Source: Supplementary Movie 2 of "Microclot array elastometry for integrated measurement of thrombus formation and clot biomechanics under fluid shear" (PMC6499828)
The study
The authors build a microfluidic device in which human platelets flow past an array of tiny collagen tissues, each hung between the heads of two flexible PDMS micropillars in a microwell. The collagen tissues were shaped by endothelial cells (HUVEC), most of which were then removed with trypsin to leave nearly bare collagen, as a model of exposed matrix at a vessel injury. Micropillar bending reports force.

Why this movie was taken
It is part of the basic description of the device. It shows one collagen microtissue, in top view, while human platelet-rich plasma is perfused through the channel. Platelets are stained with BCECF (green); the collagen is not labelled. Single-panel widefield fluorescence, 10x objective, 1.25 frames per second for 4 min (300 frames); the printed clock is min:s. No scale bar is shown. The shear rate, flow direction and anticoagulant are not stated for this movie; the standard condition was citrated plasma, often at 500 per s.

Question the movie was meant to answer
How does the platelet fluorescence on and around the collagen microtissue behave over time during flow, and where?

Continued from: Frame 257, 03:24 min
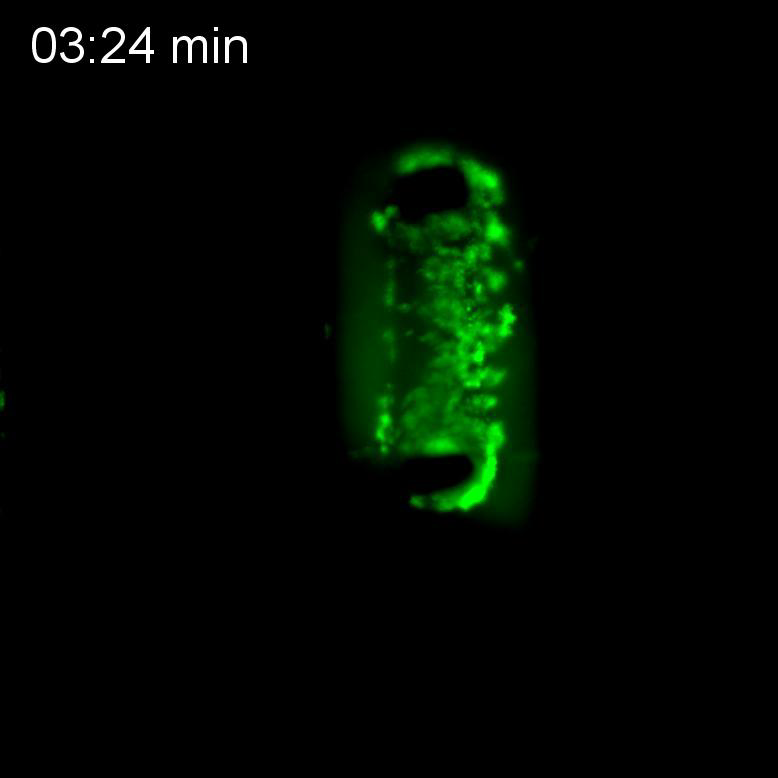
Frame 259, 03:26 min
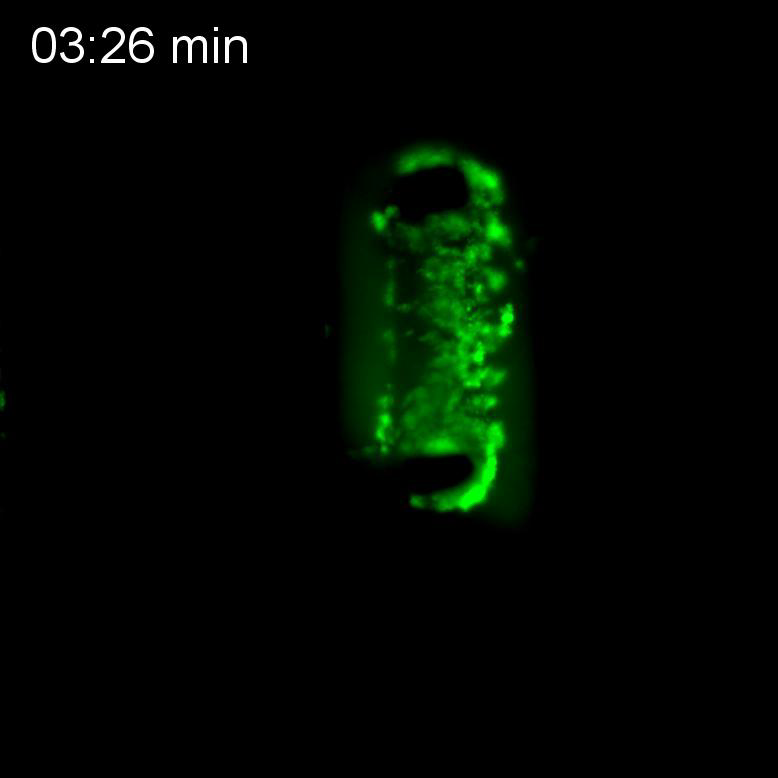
Platelets already bound to the collagen hold through these two seconds, while the tip of the hooked arm rearranges and the supply around it fluctuates. The clumps at both pillar heads, the pocket clump, the finger-base patch and the sheltered-edge beads stay put. So does the small spot outside the covered edge, which fits my suggestion that it is tethered.

The hook's tip draws in its side spike at 3:25 around a brighter, rounded spot, and narrows further by 3:26. Its platelets probably folded together or tilted into line with the optical axis as flow pushed them; loss of loose outer platelets or capture of a small clump is also possible. Given its earlier to-and-fro, one such step does not show lasting compaction.

Diffuse BCECF signal peaks at 3:25, most clearly beyond the sheltered edge, then is back at its usual level by 3:26, so this burst lasted about two seconds. The deposits gain only the added haze and lose it again; a passing group of suspended platelets remains likelier than new adhesion. The pillar heads do not visibly move.

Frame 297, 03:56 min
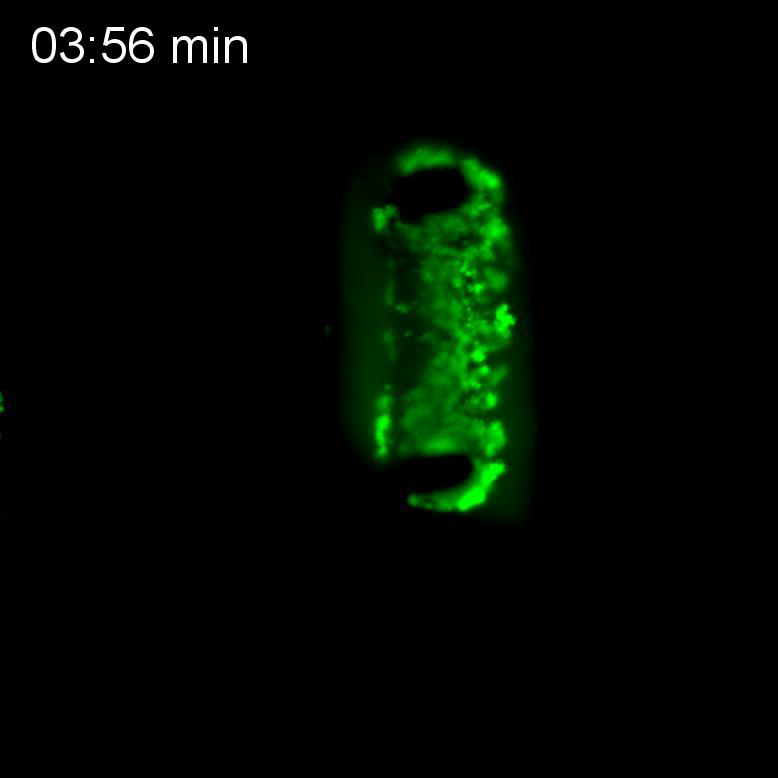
Platelet aggregates are now failing at weak links while their anchored parts hold, so even the densest deposit is not one solid plug. Near 3:48 the thinned neck joining the crescent to the covered-edge clump parts, and the gap widens through 3:56; the crescent's freed end juts outward and the clump above stays rounded. Platelet-platelet bonds probably gave way before the collagen attachments, under drag or local platelet contraction.

Within about a second of that break the sheltered corner sheds again: a tail that brightened outside it by 3:41 vanishes at 3:48, while the beads behind it merge into a denser streak. Such close timing on opposite edges hints at a brief rise in drag, but may be chance. The tethered spot near the far pillar is also lost by 3:36, so that attachment was temporary.

The sheltered-edge line dims while keeping its place and outline, more like bleaching or dye loss than detachment, so brightness there no longer tracks platelet number. The hook's tip spreads and tightens repeatedly, ending broader and lobed, which favours added platelets over steady compaction. The pillar heads show no clear inward shift, so tissue-scale contraction remains undetected.

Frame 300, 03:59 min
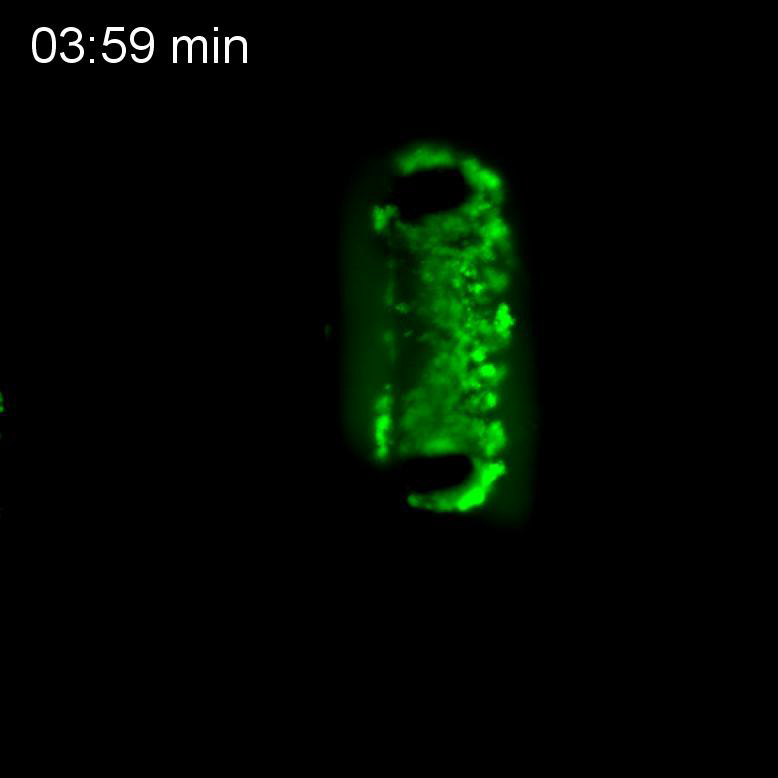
Platelets on the heavily covered edge are still capturing material as the movie ends, so deposition has not reached a plateau. Between 3:58 and 3:59 a small bright cluster at the base of the finger between the hook and the near pillar becomes a larger, rounded clump. Single platelets could hardly add so much in a second; a small aggregate probably lodged there through αIIbβ3, though with no later frame it could equally be a passing one or a brief tilt into focus.

The hook's tip loses its side lobe and narrows by 3:58, which weakens my suggestion that its broader shape meant added platelets; flexible rearrangement fits better.

The gap beside the crescent stays open and the sheltered-corner streak holds, so that break was not quickly resealed. Over four minutes platelets accumulate mainly on the edge probably facing the flow, with repeated shedding on the sheltered side. The pillar heads show no clear inward shift, so tissue-scale contraction remains undetected.

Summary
Platelets in flowing plasma adhere to nearly bare collagen and then recruit more platelets. In other work, VWF–GPIb tethers them, GPVI and α2β1 activate and anchor them [PMC6600290], and ADP, thromboxane and αIIbβ3–fibrinogen bridges build aggregates; none of these molecules is labelled here. At 0:00, platelets are scattered puncta plus a dense crescent at the near pillar. Nearly all clear puncta hold through 0:30, indicating firm adhesion. From about 0:30 growth concentrates on attached platelets, and by 2:01 one edge is heavily covered. Abrupt additions, each within a second or two (0:04 and 0:45 at the far pillar, 1:08, 1:30, 2:05, 3:05, 3:07), suggest capture of preformed aggregates alongside gradual recruitment. The opposite edge repeatedly sheds clumps (1:40, 2:08, 3:48) and refills. From about 3:00, projecting arms bend and reshape, and the crescent's link to its neighbour parts near 3:48. By 3:59 a hazy platelet layer has spread over much of the strip. The pillar heads show no clear inward shift, so contraction remains undetected.

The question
Platelet fluorescence on the tissue increases over four minutes, from scattered puncta (0:00) to a broad, lopsided deposit (2:01, 3:04), and is still changing at 3:59; mean signal over the covered half, haze included, roughly triples. It is strongest along one edge of the span and around the pillar heads; the outer part of the opposite half stays sparse except for a narrow line of beads and clusters at both pillars. Local signal rises in steps and sometimes falls as clumps leave. Diffuse signal in the well shows bursts of two to three seconds (3:04, 3:15, 3:25) that fade without lasting haze; two clumps lodge during the strongest. From about 2:15 the sheltered-edge line dims by about a third while keeping its place, probably bleaching or dye loss. The movie answers where and when clearly, but amount only partly: the brightest areas saturate, out-of-focus platelets add haze, stable platelets may fade, and there is one tissue and no bare-pillar or collagen-blocking control. It does not report force.

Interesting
1. Platelets favour one edge, while shed clumps drift away from the other. Flow probably delivers platelets to the first edge and shelters the second: at 1:40 a string of platelets stretches outward from the sheltered edge as it leaves. Uneven collagen or residual endothelium could contribute, and in another device platelets gathered on the downstream side of a block [PMC6416331]. The asymmetry is certain, its cause moderately so. Reverse the flow, track beads, and stain collagen and CD31.

2. Much deposition arrives as sudden clumps, and two lodge during the burst of haze at 3:04–3:07. This suggests that aggregates forming upstream, perhaps on neighbouring tissues, seed those downstream. I am fairly confident of the jumps, less so of their source. Image the whole array faster, and compare an isolated tissue or αIIbβ3 blockade.

3. The crescent's link breaks while its base holds, within about a second of a loss at the opposite corner (3:48), and two clumps and a corner cluster leave together (1:40). Platelet–platelet bonds or VWF strings may be weaker than collagen attachments. The breaks are clear, the mechanism speculative. Label VWF and fibrinogen, step the shear, and add blebbistatin to separate drag from platelet contraction.

